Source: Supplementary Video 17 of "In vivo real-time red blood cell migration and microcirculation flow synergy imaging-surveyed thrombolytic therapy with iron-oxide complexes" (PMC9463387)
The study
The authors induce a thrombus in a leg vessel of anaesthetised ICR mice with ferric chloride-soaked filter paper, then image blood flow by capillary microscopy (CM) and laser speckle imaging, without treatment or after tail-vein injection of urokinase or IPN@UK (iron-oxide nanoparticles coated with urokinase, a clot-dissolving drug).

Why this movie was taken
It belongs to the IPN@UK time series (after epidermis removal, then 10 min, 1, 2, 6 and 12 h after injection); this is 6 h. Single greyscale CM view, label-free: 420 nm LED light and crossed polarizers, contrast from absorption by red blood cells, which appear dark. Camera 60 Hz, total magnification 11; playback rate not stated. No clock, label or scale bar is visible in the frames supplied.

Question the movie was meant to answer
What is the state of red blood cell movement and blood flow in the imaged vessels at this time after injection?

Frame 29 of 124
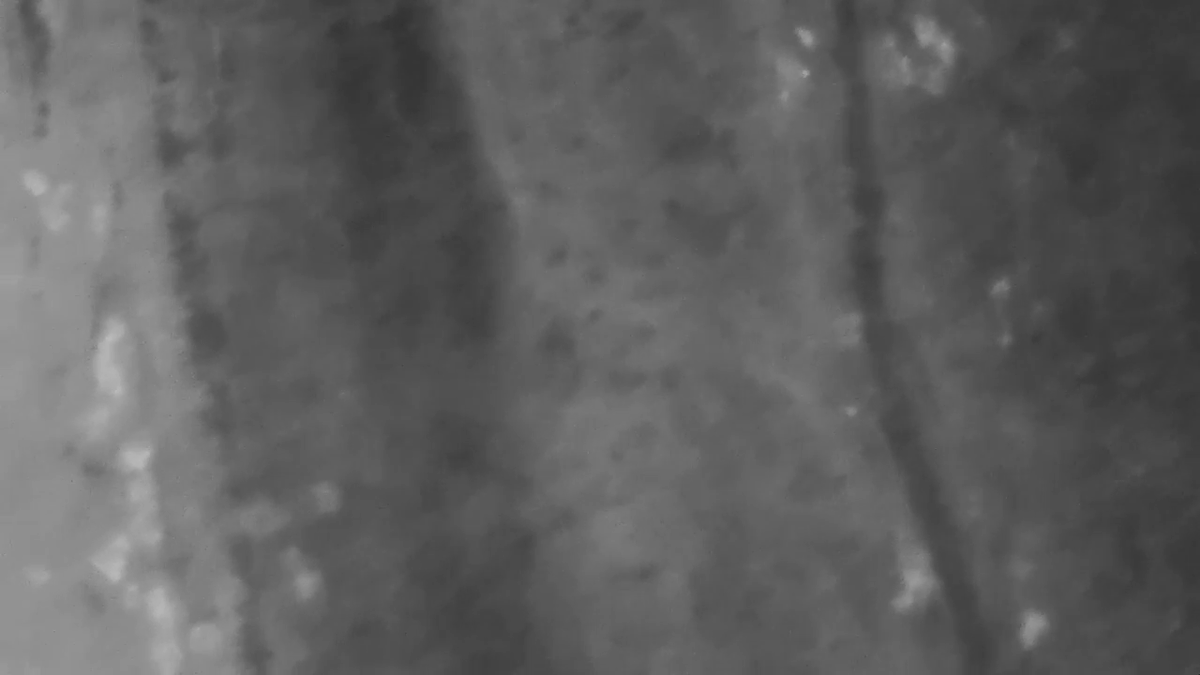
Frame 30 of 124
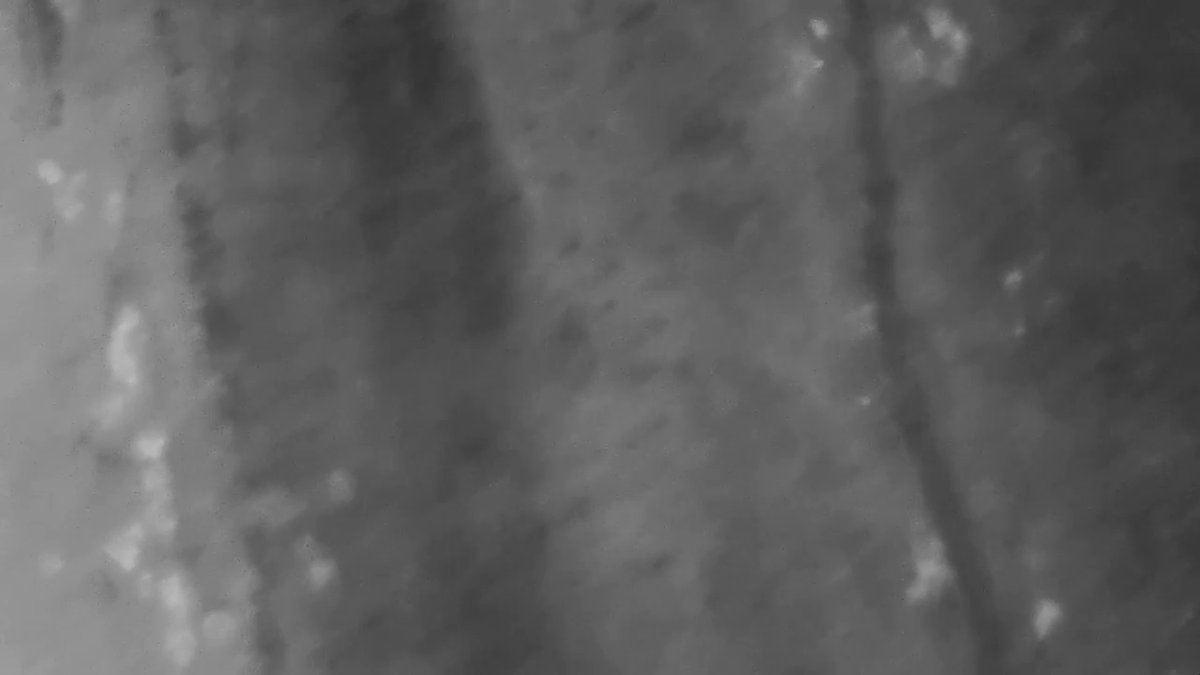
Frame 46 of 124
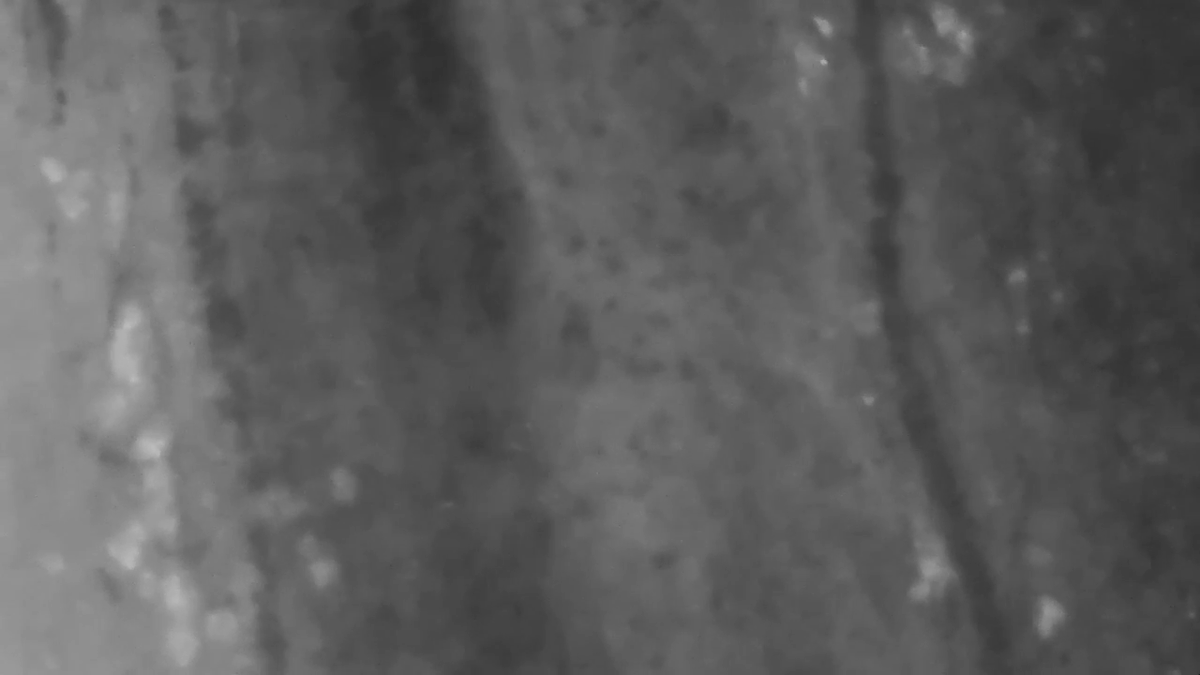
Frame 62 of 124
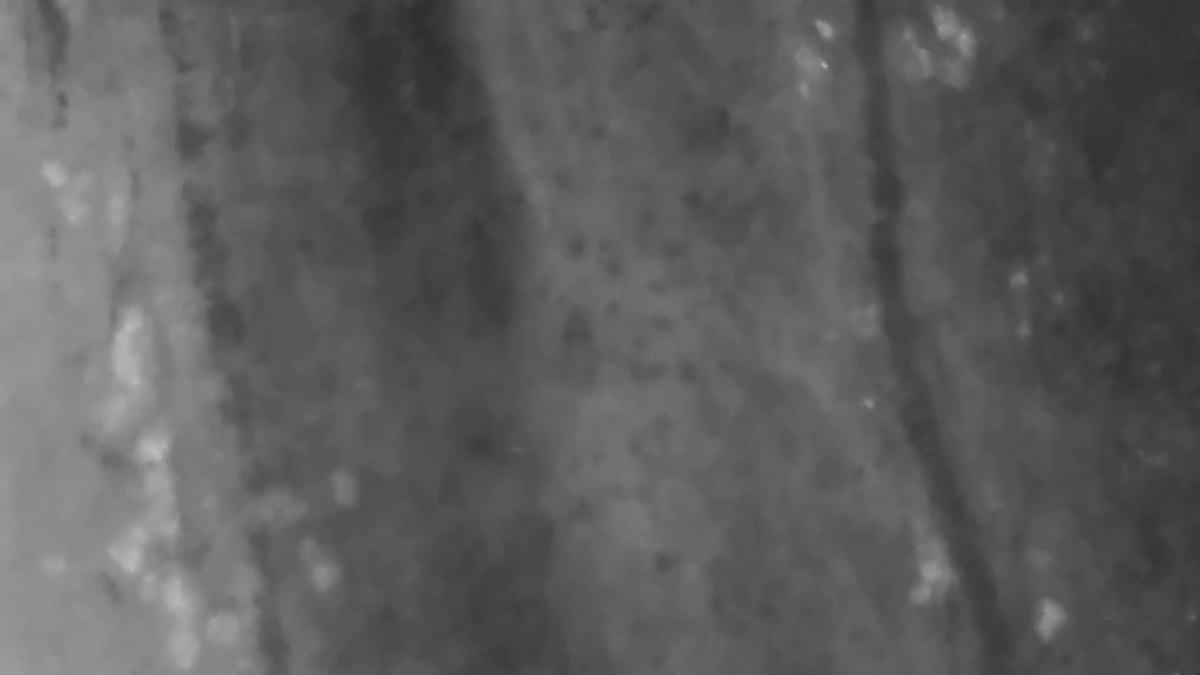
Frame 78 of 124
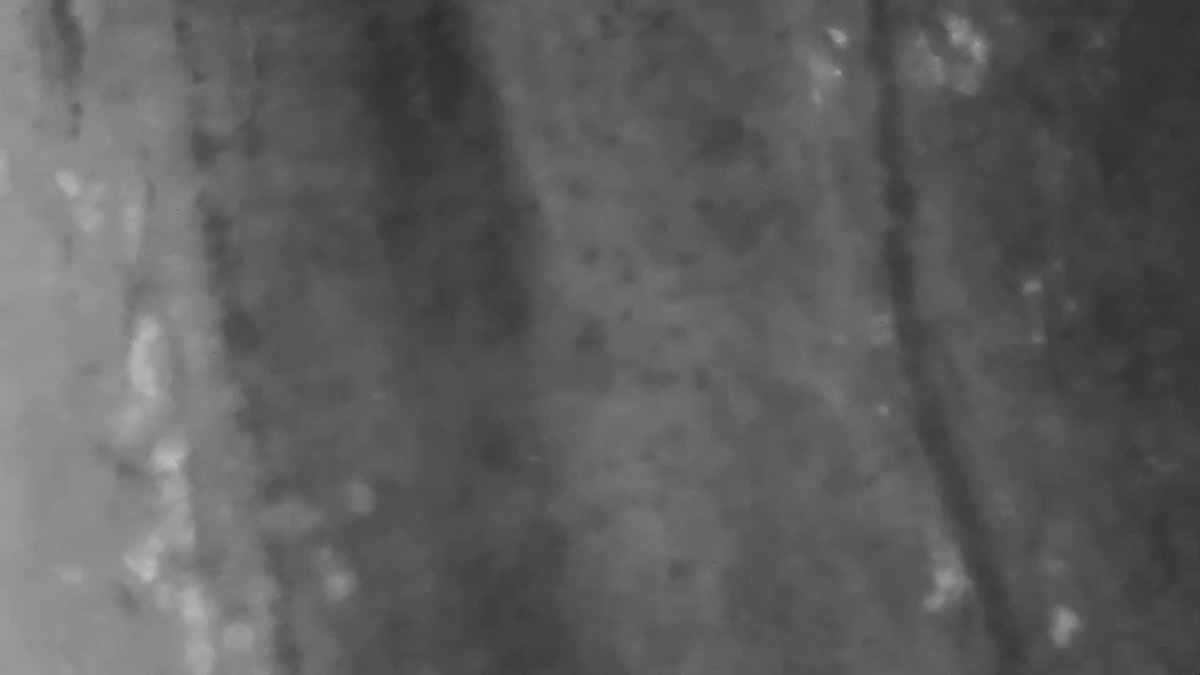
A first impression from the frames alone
One-sided red-cell stream beside an apparently still, paler part of the same vessel. In frames: faint darker packets pass one way along the dense side in the steady stretches (about 14-28, 46-62, 65-76, 82-93), while the paler part, which takes up more of the width, shows no matching movement. Established: a wide vessel full of flowing blood should absorb strongly at 420 nm over most of its width, and packed red cells do not normally keep to one wall. Inference: the lumen may be only partly reopened, with a channel beside clear (platelet- or fibrin-rich) clot or cell-poor plasma. It could also hold two unmixed streams from an upstream junction. A third option is that only the dense lane is vessel and the pale band is other tissue. A channel along one wall would be a specific geometry of partial thrombolysis.

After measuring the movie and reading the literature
Moving blood confined to one vessel edge
In one recording of a mouse leg vessel after clot-dissolving treatment, detectable blood movement runs one way in a thin strip along one edge, while no movement was detected in the rest of the broad band, including most of its dark side; the movies labelled '2 h' and '6 h' are overlapping cuts of that one recording.

What could not be tested comes first. There is no depth, plasma or fibrin signal, no replicate animal was identified, and the untreated and urokinase-only movies were not opened. The pre-injury movie, which should show full-width flow, gave almost no signal. 'Still' below therefore means 'no movement detected'.

The broad band in this movie has a darker side facing a narrow neighbouring vessel and a wider pale side. The first reader saw packets pass along the dark side only. After cancelling camera drift I made kymographs along straightened lines. Packets do move, towards the top of the image, just inside the edge. The directional score is 0.34-0.51 in 6 of 6 steady stretches, against 0.034 ± 0.023 in 20 null blocks. In the recording's continuation it falls to 0.21 and then to null, with the view drifting further.

The description needs narrowing. Movement occupies about 60-70 of some 330 pixels, less than half of the dark lane. The remaining dark lane scores like tissue, apart from 0.10 in one stretch. Darkness alone does not mark detectable flow; packed stationary cells are one inferred reason. Movement at half the strip's contrast would be detected in the pale part; at 0.3 it is borderline.

One of four other independent recordings repeats it: 12 h, same edge. At 10 min and 1 h none is found at similar noise, but in different fields. The pre-injury recording is uninformative. The '2 h' movie is no repeat: frames 43-124 here are its frames 1-82, with identical drift. The time label is therefore uncertain, although the paper plots different speeds for the two times. I make no claim about how this arose.

The leading explanation is a thin perfused path beside one wall of an incompletely open vessel (about 40%, inferred). Rivals are a separate small vessel along the edge (about 30%) and wider flow visible only there (about 22%). Drug action as the cause is untested.

The source reports average recovery, not where across the vessel cells move; its text supplement adds nothing on this. Flow returning through part of a resolving thrombus is known. What remains new is only the strip's position and narrowness in this recording. The decisive test is depth-resolved or Doppler OCT with plasma and fibrin labels before and after treatment.

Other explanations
1. A separate small vessel (companion or wall vessel) at or over the edge: about 30%. FOR: the strip is narrow with a sharp inner limit; small vessels cross the band in the 1 h movie; dark vessel-like outlines near this edge are seen at 12 h. AGAINST: no second outline separates strip from dark lane in the main movie.
2. Whole lumen flowing, texture visible only at the edge (focus, fast or uniform flow, cell-poor plasma): about 22%. FOR: the pre-injury vessel gave only 0.03-0.11. AGAINST: no signal to 120 px/frame, but that range also failed to show flow in S13; movement at 0.5x the strip's contrast would be seen, 0.3x is borderline.
3. Two unmixed streams from a junction: under 5%. No junction in view and only one stream detected.
4. Drift, registration or compression artefact: under 5%. Localised and present in 6 of 6 stretches; tissue and pale nulls near zero.
5. Pale band not lumen: compatible with 1; untestable without depth.

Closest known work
Nearest opened besides the source: PMC6587539 (review of venous thrombus resolution, passages read): flow is restored through a resolving thrombus, with endothelial-lined channels late in resolution. Same: flow returns in part of the lumen. Differs: late remodelling, not a strip along one wall within hours.
PMC9463387 (source, opened): same movie; recovering speed, not geometry.
Not opened, abstract openings only: PMC4707866 (model of thrombolysis under flow); PMC11575800 (in vitro recanalization with red-cell-dominant clots); PMC4629197 (tPA in rat carotid occlusion).
Left as new: only the position and narrowness of the detectable stream in this one recording. Four limited searches found no label-free movie of such a strip, which does not show that none exists.

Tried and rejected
Fine-scale 2D residual cross-correlation: no directed motion anywhere, even in the strip, so unusable as a negative. Two-frame correlation (peak only -0.5 to -1.5 px/frame, near the zero-shift value) and a minimum-tracker: too noisy for speed. First stitched slant-stack: weaker contrast; sign convention checked against kymographs. All-movies analysis returned no output and was rerun in two parts. Stitched continuation from S16: strip score 0.21, then 0.064, counted as a weakening. Wide-speed search: strip seen at 20-60 px/frame only weakly (0.14 main, 0.04 at 12 h), nothing at 60-120, and no flow in S13. My first report said that 0.3x contrast would be clearly detected; that was too strong, because pale left at 0.3x (0.061) lies within the null range.

